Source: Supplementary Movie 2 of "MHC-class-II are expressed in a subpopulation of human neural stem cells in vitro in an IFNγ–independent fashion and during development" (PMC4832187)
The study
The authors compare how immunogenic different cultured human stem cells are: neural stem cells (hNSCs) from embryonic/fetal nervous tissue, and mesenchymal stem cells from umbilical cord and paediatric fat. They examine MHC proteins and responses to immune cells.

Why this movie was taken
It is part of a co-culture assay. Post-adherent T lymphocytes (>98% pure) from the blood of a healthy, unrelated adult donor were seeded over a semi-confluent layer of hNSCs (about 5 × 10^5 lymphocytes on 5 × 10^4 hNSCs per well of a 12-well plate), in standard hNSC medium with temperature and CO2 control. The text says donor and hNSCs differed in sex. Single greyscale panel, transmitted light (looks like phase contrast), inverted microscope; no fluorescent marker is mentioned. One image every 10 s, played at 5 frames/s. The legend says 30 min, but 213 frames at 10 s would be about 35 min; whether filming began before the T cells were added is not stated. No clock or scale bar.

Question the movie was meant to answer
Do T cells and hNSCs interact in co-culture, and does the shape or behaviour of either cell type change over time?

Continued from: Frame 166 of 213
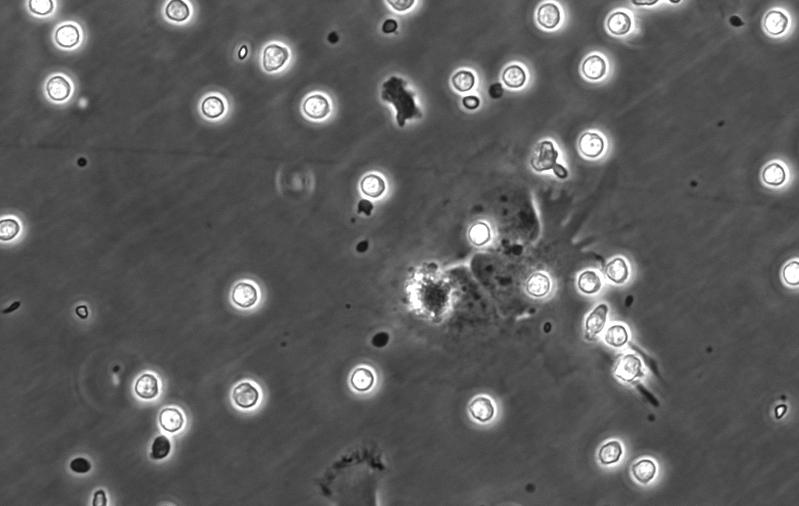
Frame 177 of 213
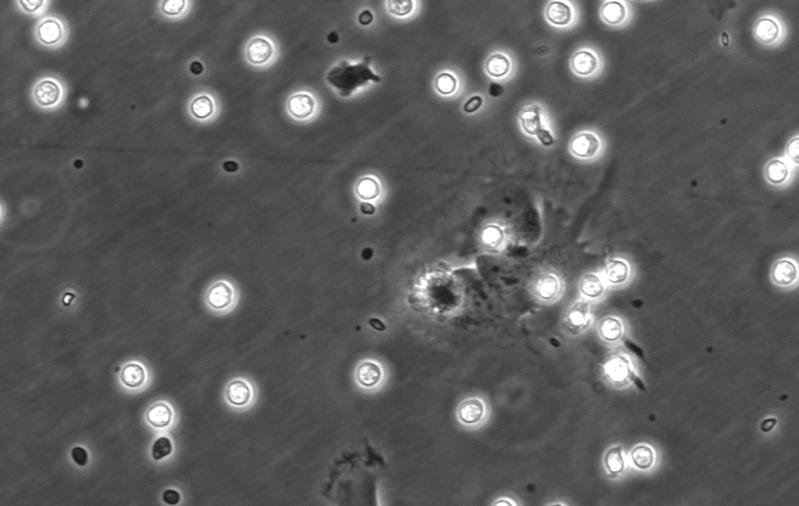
The central hNSC's slipping process is now shortening: both dark strands beyond the T cells draw steadily toward the cell body, as expected when a tensed process loses its far adhesion. The lowest T cell moves the same way and rounds up, so the advance I attributed to drift could also be carriage by this process. The spindle T cell above shifts toward the central hNSC, trailing a tail, probably a uropod, then rounds up beside it.

Two round T cells over the hNSC bodies creep against the drift by less than half a diameter while the nearby hNSC margin hardly moves. Adhesion with slow crawling fits best, and neither spreads. The blebbing hNSC also edges farther toward its neighbour.

The T cell that left the uppermost hNSC keeps going, reshaping its front ahead of a persistent tail. The dark, ruffled T cell draws out a long tail, then retracts it as it crawls away from the hNSCs. Motility thus continues without hNSC contact.

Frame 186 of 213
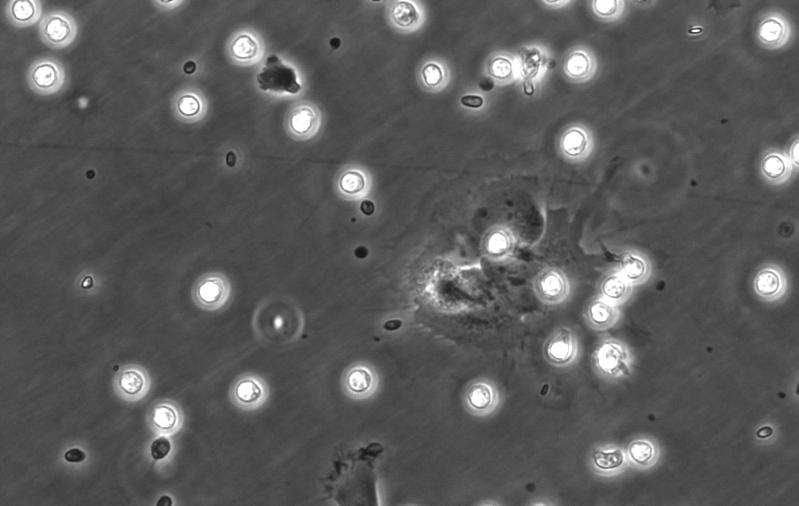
A T cell polarises against the hNSC layer: the one beside the central hNSC's outer margin puts out a small dark protrusion toward that edge, stretches into a dumbbell, then rounds its body while keeping a flat, dark protrusion on or near the edge. An actin-driven pseudopod probing the hNSC fits best, though neighbouring T-cell contact could also prompt it. The former spindle T cell repolarises and crawls away, tail behind. The strands beside the lowest T cell shrink to ragged remnants at its surface, so they may be its own protrusions rather than the slipping hNSC process I described.

The collapsed hNSC loses most of its bright knobs and looks flatter, mainly at the last image. Subsiding blebs and partial respreading would argue against irreversible death. Many cells make unusually large steps then, suggesting a filming gap, so the speed is uncertain.

Away from the hNSCs, two polarised T cells crawl on and meet round ones.

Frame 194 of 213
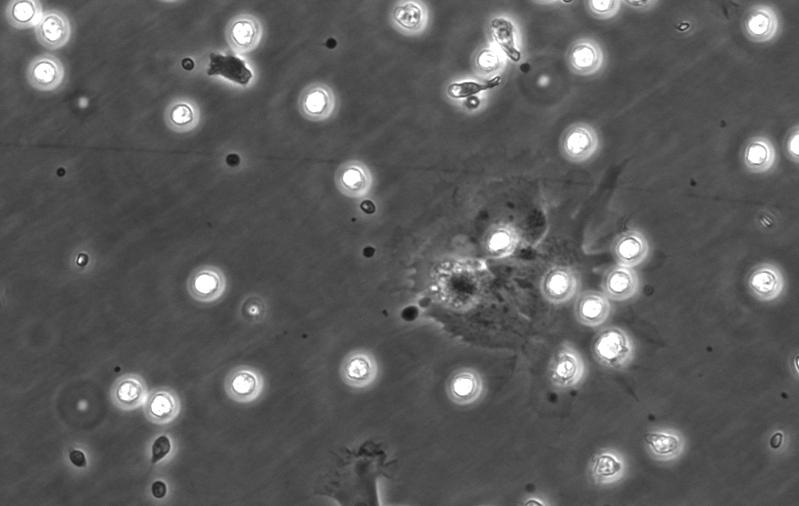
The collapsed hNSC is flattening further, which strengthens the case for partial recovery over irreversible death. Over about 80 s its glare fades and the dark centre stands out, ringed mainly on its outer side by small beads, either remaining blebs or vesicles. The serrated sheet beneath it also becomes clearer, as expected of a lamella held by scattered adhesions, though which hNSC owns it is uncertain.

The T-cell probe proves brief: the protrusion toward the central hNSC shrinks within 10-30 s, lingers as a knob, then disappears as the cell rounds up. Another T cell, at the hNSCs' lower margin, flattens into an angular shape but then moves away, so this spreading did not become lasting arrest. The two round T cells over the hNSC bodies barely move and remain unspread; free T cells now scarcely drift either, so holding position no longer tests adhesion.

Far from any hNSC, a round T cell stretches out a tail within roughly 20 s beside other T cells, and a touching pair separates and reshapes. Motility therefore still requires no hNSC contact.

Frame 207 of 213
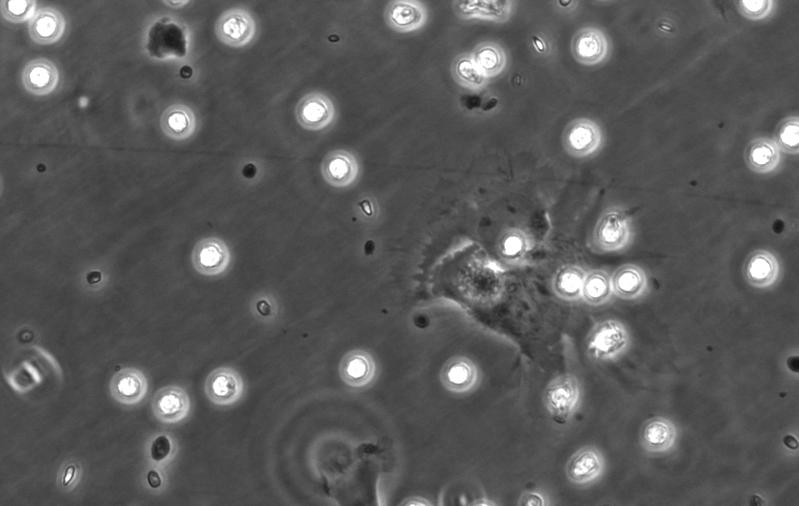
The collapsed hNSC is respreading, which further favours recovery over irreversible death. Its blebs subside mainly over the first 70 s, while a curved ridge and a beaded, scalloped lamella emerge on its outer side, consistent with renewed actin-driven protrusion. Meanwhile, the serrated lower margin retracts into a smoother, brighter concave edge, so tension and spreading occur together in this hNSC cluster, though cell ownership remains uncertain. No T cell touches the respreading side.

At the central hNSC's outer margin, a T cell, probably the earlier prober, elongates within 20 s and shifts onto the margin, with folds and dark projections. This is renewed engagement, but whether it is recognition is unproven. Another T cell crawls a little over one diameter away from the lower margin while free cells barely drift, drawing out a broad tail, probably a uropod still attached behind it. Round T cells over the hNSC bodies remain unspread; three line up in contact.

Far away, the dark, ruffled T cell keeps crawling minutes after leaving the hNSCs. It had touched them earlier, so this shows that motility outlasts contact, not that contact was never needed.

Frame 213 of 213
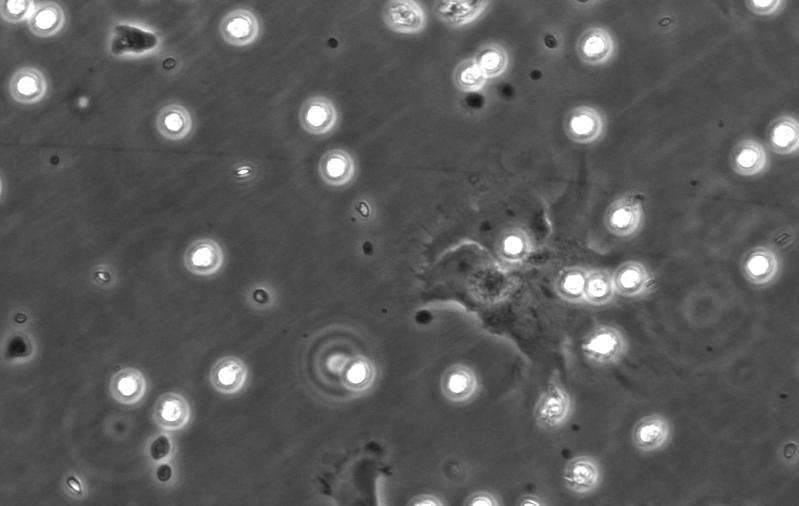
The hNSCs are flattening again at the end, while T-cell engagement at their margins stays short-lived. The recovering hNSC loses most of the bright glare beside its nucleus within about 20 s, and its curved ridge and scalloped lamella persist, as continued respreading would predict. The lower hNSC process shows dark, spiky ruffles along its arc, with no T cell in contact.

The T cell beside the uppermost part of the layer rounds up and shifts more than half a diameter outward, toward its thin dark projection, exposing the hNSC edge. The projection contracts to a knob in the last 10 s, suggesting a pseudopod rather than a uropod. Its lower neighbour stays and compacts, keeping short projections. The cell leaving the lower margin becomes a teardrop, its tail still pointing back. The round trio remains unspread.

The dark T cell crawls more than one round-cell diameter, broad end first, now far from any hNSC. Contact therefore occurs, but this movie shows no stable synapse, and without a T-cell-free control it cannot assign the hNSC changes to T cells.

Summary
Adherent hNSCs balance actin-driven spreading against actomyosin tension held by adhesions, while T cells sink onto them, drift, adhere weakly or crawl. Times assume 10 s per frame; a pause at frame 9, when the field abruptly brightens, and a probable gap at frame 186 make them approximate. For the first minute, hNSCs ruffled with no T-cell contact visible. Rings, probably sinking T cells, appeared at about 1.5 min; the first cell settled by about 3 min, and at about 4 min one landed on the central hNSC and crawled off it within about a minute. The bipolar hNSC lost its peak before any settled T cell reached it. A T cell then leaned on its process and body from about 6 to 16 min while it pulled in its tail and shortened; it became a blebbing ball by 22 min, after that T cell had come free. The central hNSC's tensed lower edge gave way by about 26 min. From about 31 min the collapsed hNSC flattened, and by 35 min a lamella spread from its outer side, favouring recovery over irreversible death, though its ownership is uncertain. Most T cells stayed round. Some paused at hNSCs, and a minority polarised reversibly and crawled, with or without hNSC contact. The general T-cell drift slowed from about 0.7 cell diameters per minute to almost nothing, so holding still means less late in the movie.

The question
The movie answers partly. T cells and hNSCs do meet: one lands on an hNSC (frame 24), one stays against the bipolar hNSC for about 10 min (36-98), others linger at margins (79-131), move over hNSC bodies against the drift (139-147), and polarise or probe at margins (156-166, 186, 207). Contacts last from under a minute to about 10 min. Round T cells that remain over the bodies do not spread, so I see no mature synapse. Both cell types change shape: hNSCs contract, bleb and respread (36-213), and T cells polarise and round up again. The cause is unresolved. hNSC remodelling began before settled contact and some T cells polarise away from hNSCs, but the hNSC that collapsed was also the one with the longest visible T-cell contact at its side. In the paper's shorter hNSC movie, another hNSC rounds into a blebbing ball within about a minute with several T cells against it; in the 10 min hADSC movie I saw no comparable collapse as T cells settled. Those are different fields, times and cell types, not a T-cell-free or autologous control, so allorecognition is neither shown nor excluded.

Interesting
First, an hNSC collapses, blebs and apparently respreads. Contact with the T cell at its side could contribute, but so could medium addition, cooling or a soluble factor. In human neural progenitors, lysophospholipids cause transient ROCK-dependent rounding, and in neuronal cell lines rounding starts about 5 min after lysophosphatidic acid and reverses after about 20 min (PMC2621239), roughly the course here. I am fairly sure of the collapse, moderately of recovery, since late focus changes affect brightness; the cause is a guess. Compare medium alone, T-cell-conditioned medium and T cells, imaging actin and a death dye, with ROCK inhibition.

Second, a few T cells crawl persistently. The dark, ruffled one is the cell that first landed on the central hNSC; it later flattened onto the dish and crawled at about one diameter per minute. Others polarise without ever visibly touching an hNSC. They could be pre-activated T cells or residual monocytes among the roughly 2% impurity. The motility is clear; the identity is a guess. Live CD3 and CD14 labelling would tell.

Third, T cells resting over hNSC bodies stay round, and one held beside the central hNSC hops more than a diameter in 10 s, then returns to its old place over about two minutes. This could reflect weak, tether-like adhesion or little antigen recognition. The rounding and the hop are clear, their meaning uncertain. Image calcium and LFA-1 against autologous and interferon-γ-treated hNSCs, with MHC and ICAM-1 blockade.

